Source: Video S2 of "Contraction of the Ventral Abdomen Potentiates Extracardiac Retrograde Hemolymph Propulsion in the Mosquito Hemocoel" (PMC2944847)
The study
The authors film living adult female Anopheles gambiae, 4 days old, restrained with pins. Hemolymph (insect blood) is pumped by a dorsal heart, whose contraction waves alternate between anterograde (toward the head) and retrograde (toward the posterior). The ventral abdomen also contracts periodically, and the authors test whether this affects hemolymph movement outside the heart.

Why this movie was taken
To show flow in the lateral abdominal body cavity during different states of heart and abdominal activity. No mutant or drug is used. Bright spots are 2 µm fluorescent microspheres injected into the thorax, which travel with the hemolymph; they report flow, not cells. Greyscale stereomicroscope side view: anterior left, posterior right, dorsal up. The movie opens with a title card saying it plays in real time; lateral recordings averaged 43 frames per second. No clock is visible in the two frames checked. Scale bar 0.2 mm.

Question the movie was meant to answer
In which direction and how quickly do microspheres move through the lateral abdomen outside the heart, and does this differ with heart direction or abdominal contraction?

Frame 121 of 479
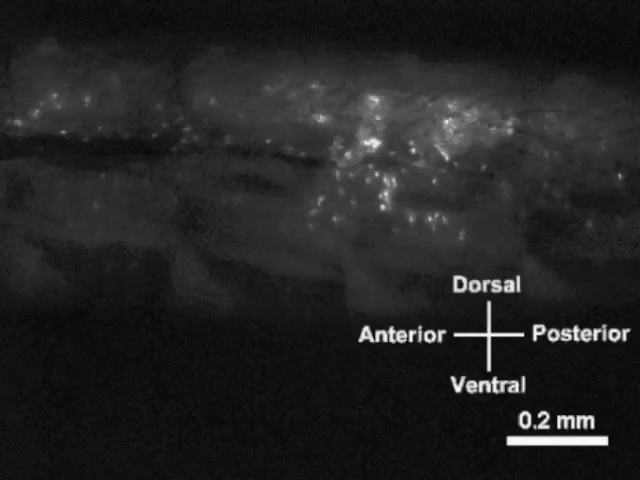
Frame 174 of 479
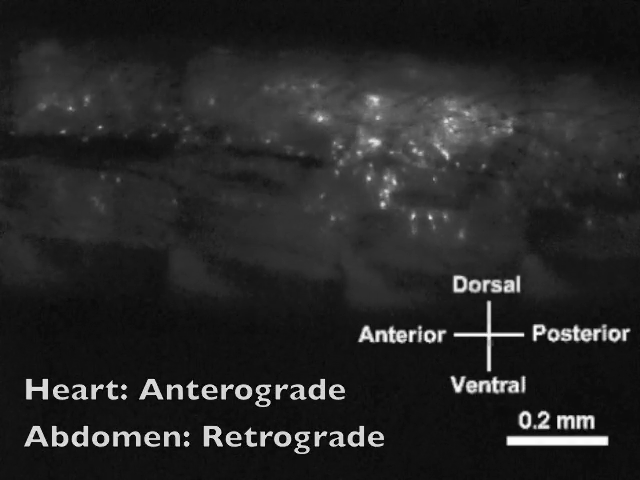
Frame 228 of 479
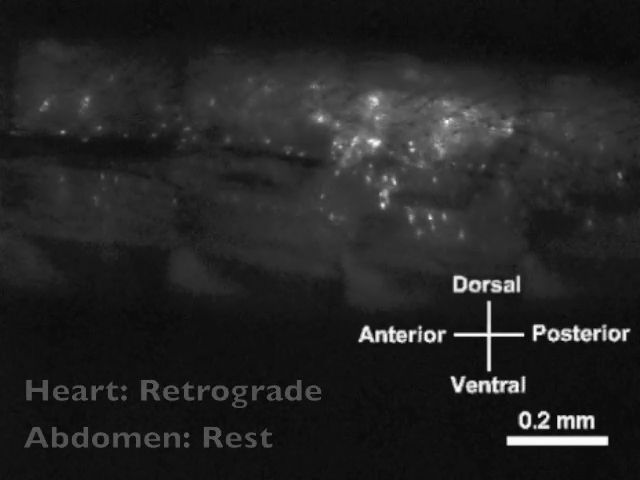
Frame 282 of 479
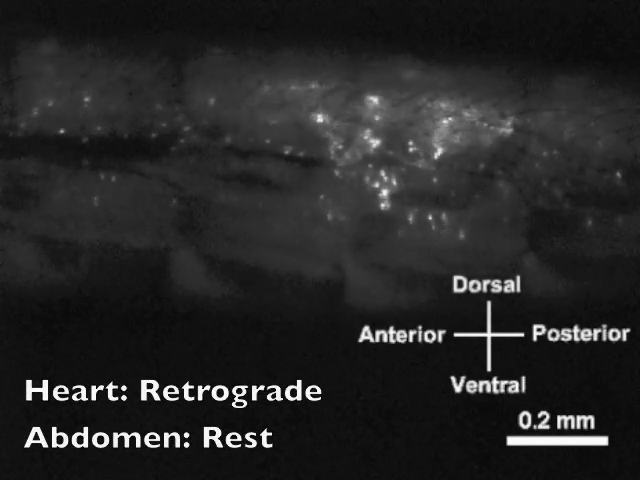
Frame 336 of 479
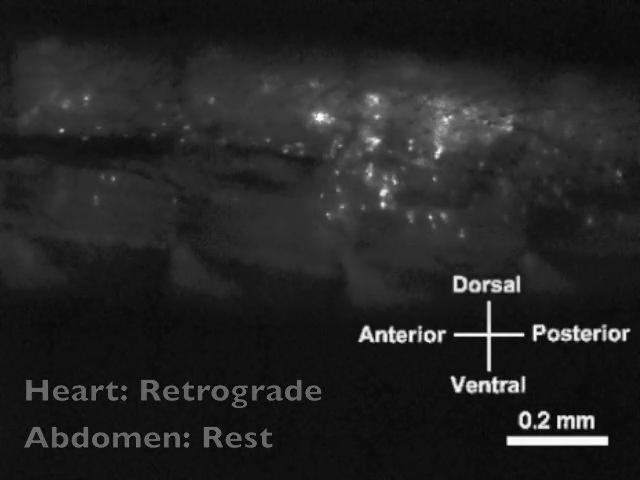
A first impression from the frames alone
Wall contractions occur only during captioned anterograde heartbeat, stop before the reversal and restart after a delay. Contractions peak near frames 158, 193, 400, 431 and 466, with another ending at 121. None occurs during captioned retrograde pumping (about 211-360). The last peak falls about 18 frames before the retrograde caption starts, and the first returns about 40 frames after the anterograde caption starts. The interval within bouts is steady at about 31-35 frames. Inferred: a shared neural or mechanical signal gates the wall pump so that its rearward wave never opposes forward return flow. The delay means the wall does not simply start with the heart. One cycle cannot exclude coincidence.

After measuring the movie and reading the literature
Belly-wall pumping pauses when mosquito heart reverses
In the paper's three clips the mosquito's belly wall squeezes only while the heart pumps toward the head, pausing around each reversal and restarting after a delay; this is real, but it is the main published result of the paper the movie comes from.

What could not be established comes first. This clip holds one bout end and one restart, and sliding its six wall contractions against the heart record leaves none in retrograde time for 16% of shifts; S1 gives 16.5%. Neither clip proves coupling alone. No mechanism was tested.

The observation itself is right. In a restrained female Anopheles the pale ventral patches are pushed downward at about frames 156, 192, 402, 432 and 466, with another contraction ending at 121. All six lie in captioned anterograde time. Edge tracking repeats the times and shows the rear patch lagging by about three frames, a rearward wave, although side-wall bands gave inconsistent lags. During retrograde pumping patch 1's largest fast excursion is 0.35 px, against 3.67 and 1.58 px in bouts. The dorsal control is flat across the first bout, retrograde and rest, but rises to 0.96 px in the second bout, so some body motion is mixed in.

The captions were checked against microsphere flow: in the main region it is rearward before about frame 210, forward from 226 to 360, then rearward again. Two side lanes are noisier. The last wall peak precedes the retrograde caption by 18-22 frames and the wall resumes about 30 frames after the anterograde one. As contractions are 30-36 frames apart, an early stop cannot be told from a stop at the reversal.

In S1, 14 of 14 contractions fall in the anterograde boxes of Fig. 2, one of them on the boundary. In S3, four of four strong contractions fall in captioned contraction periods in the two regions that show them; other edges move more during retrograde, at heartbeat-like intervals. The wall is therefore not still during retrograde pumping; it lacks the contractions.

The paper reports all this. Its abstract states the rule. In 30 mosquitoes 100% of contractions start in anterograde periods, bouts begin 0.79 s in and end within 0.25 s of reversal, and 5% of contractions finish after it (Table 2). Fig. 2 plots the delay and the stop.

The first reader's shared neural or mechanical signal is compatible but untested. The authors hypothesise that pressure must build before the wall pump starts; their attempt to separate heart and wall with anaesthetics was unsuccessful. The nearest other paper opened, on beetles, cites abdominal pumping correlated with heartbeat in pupae. Nothing is left as new beyond frame-level timing, so interest is low.

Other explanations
1. Coincidence: not excluded by this clip (0.16) or S1 (0.165) alone; very unlikely given n=30 in the paper; about 2%.
2. Captions drawn from the wall rather than the heart: bead flow reverses near both caption changes, though bead flow outside the heart is not a direct heart reading and side lanes were noisy. Fig. 2 measures the heart itself for S1; about 3%.
3. Sway, focus change or splicing: main excursions are local to ventral patches and travel rearward; no large jump within the footage. Against me, the dorsal control does move more in the second bout (0.96 px); about 3%.
4. Restraint induces the coupling: authors saw it in unrestrained mosquitoes, data not shown. Fluorescence light changed 5 of 6 heart measures (Fig. S1), so rates here may not be natural; about 3% for the coupling itself.
5. Pressure build-up versus a central neural programme: not separable; needs simultaneous pressure or nerve recording, which cannot be done from these files.
6. Purpose, 'so that its rearward wave never opposes forward return flow': inference. The authors' version is relief of the pressure difference.

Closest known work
Nearest: PMC2944847 (the source, opened). Same phenomenon, species and movies, with n=30. Left as new: only frame-level timing of this clip, which is not a finding.
PMC6465363 (opened, passages): beetle abdominal movements and hemocoel pressure. It says abdominal pumping has been correlated with heartbeat patterns in some pupae, and cites Wasserthal 1976 (Lepidoptera) and 2012 (blowfly) on heartbeat reversal and abdominal movements (titles only, not opened). Differs: no timing against heart reversals in the passages read.
PMC6121077 (opened by keyword): no passage matched abdominal contraction.

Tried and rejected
Results against or unhelpful: circular-shift tests, 0.16 and 0.165, not significant. Dorsal control larger in the second bout. In S3, the front lower edge and the upper edge move more during retrograde than during contraction bouts (vertical SD 0.82 vs 0.51 and 0.34 px; 0.62 vs 0.31 and 0.40), as regular ripples about 13 frames apart, probably heartbeat boluses distending the body (inference). So 'no contractions' in retrograde does not mean 'no wall movement'. The band at x190 in S3 does not separate the states.
Registration of the rear patch failed in a check (box overlapped axis lettering); edge tracking replaced it. Box registration suggested patch 2 led patch 1 by about 3 frames, against a rearward wave; edge tracking gave about 0, +1 and +3 frames front to back. Bands on the side wall ahead of and between the patches (x100-150 and x260-310) gave inconsistent lags (+8, -3) and weak correlation, so the wave direction rests on the pale patches only.
Contraction rate: 30-36 frames is about 0.9 per second if the file runs at 30 frames per second, below the paper's 1.98 ± 0.34 Hz. The frame rate is assumed; the 14-frame ripple would then be about 2.1 Hz, near the heart rates in Fig. S1. Unexplained, not pursued.
The S1 heart kymograph did not resolve direction; Fig. 2 was used.

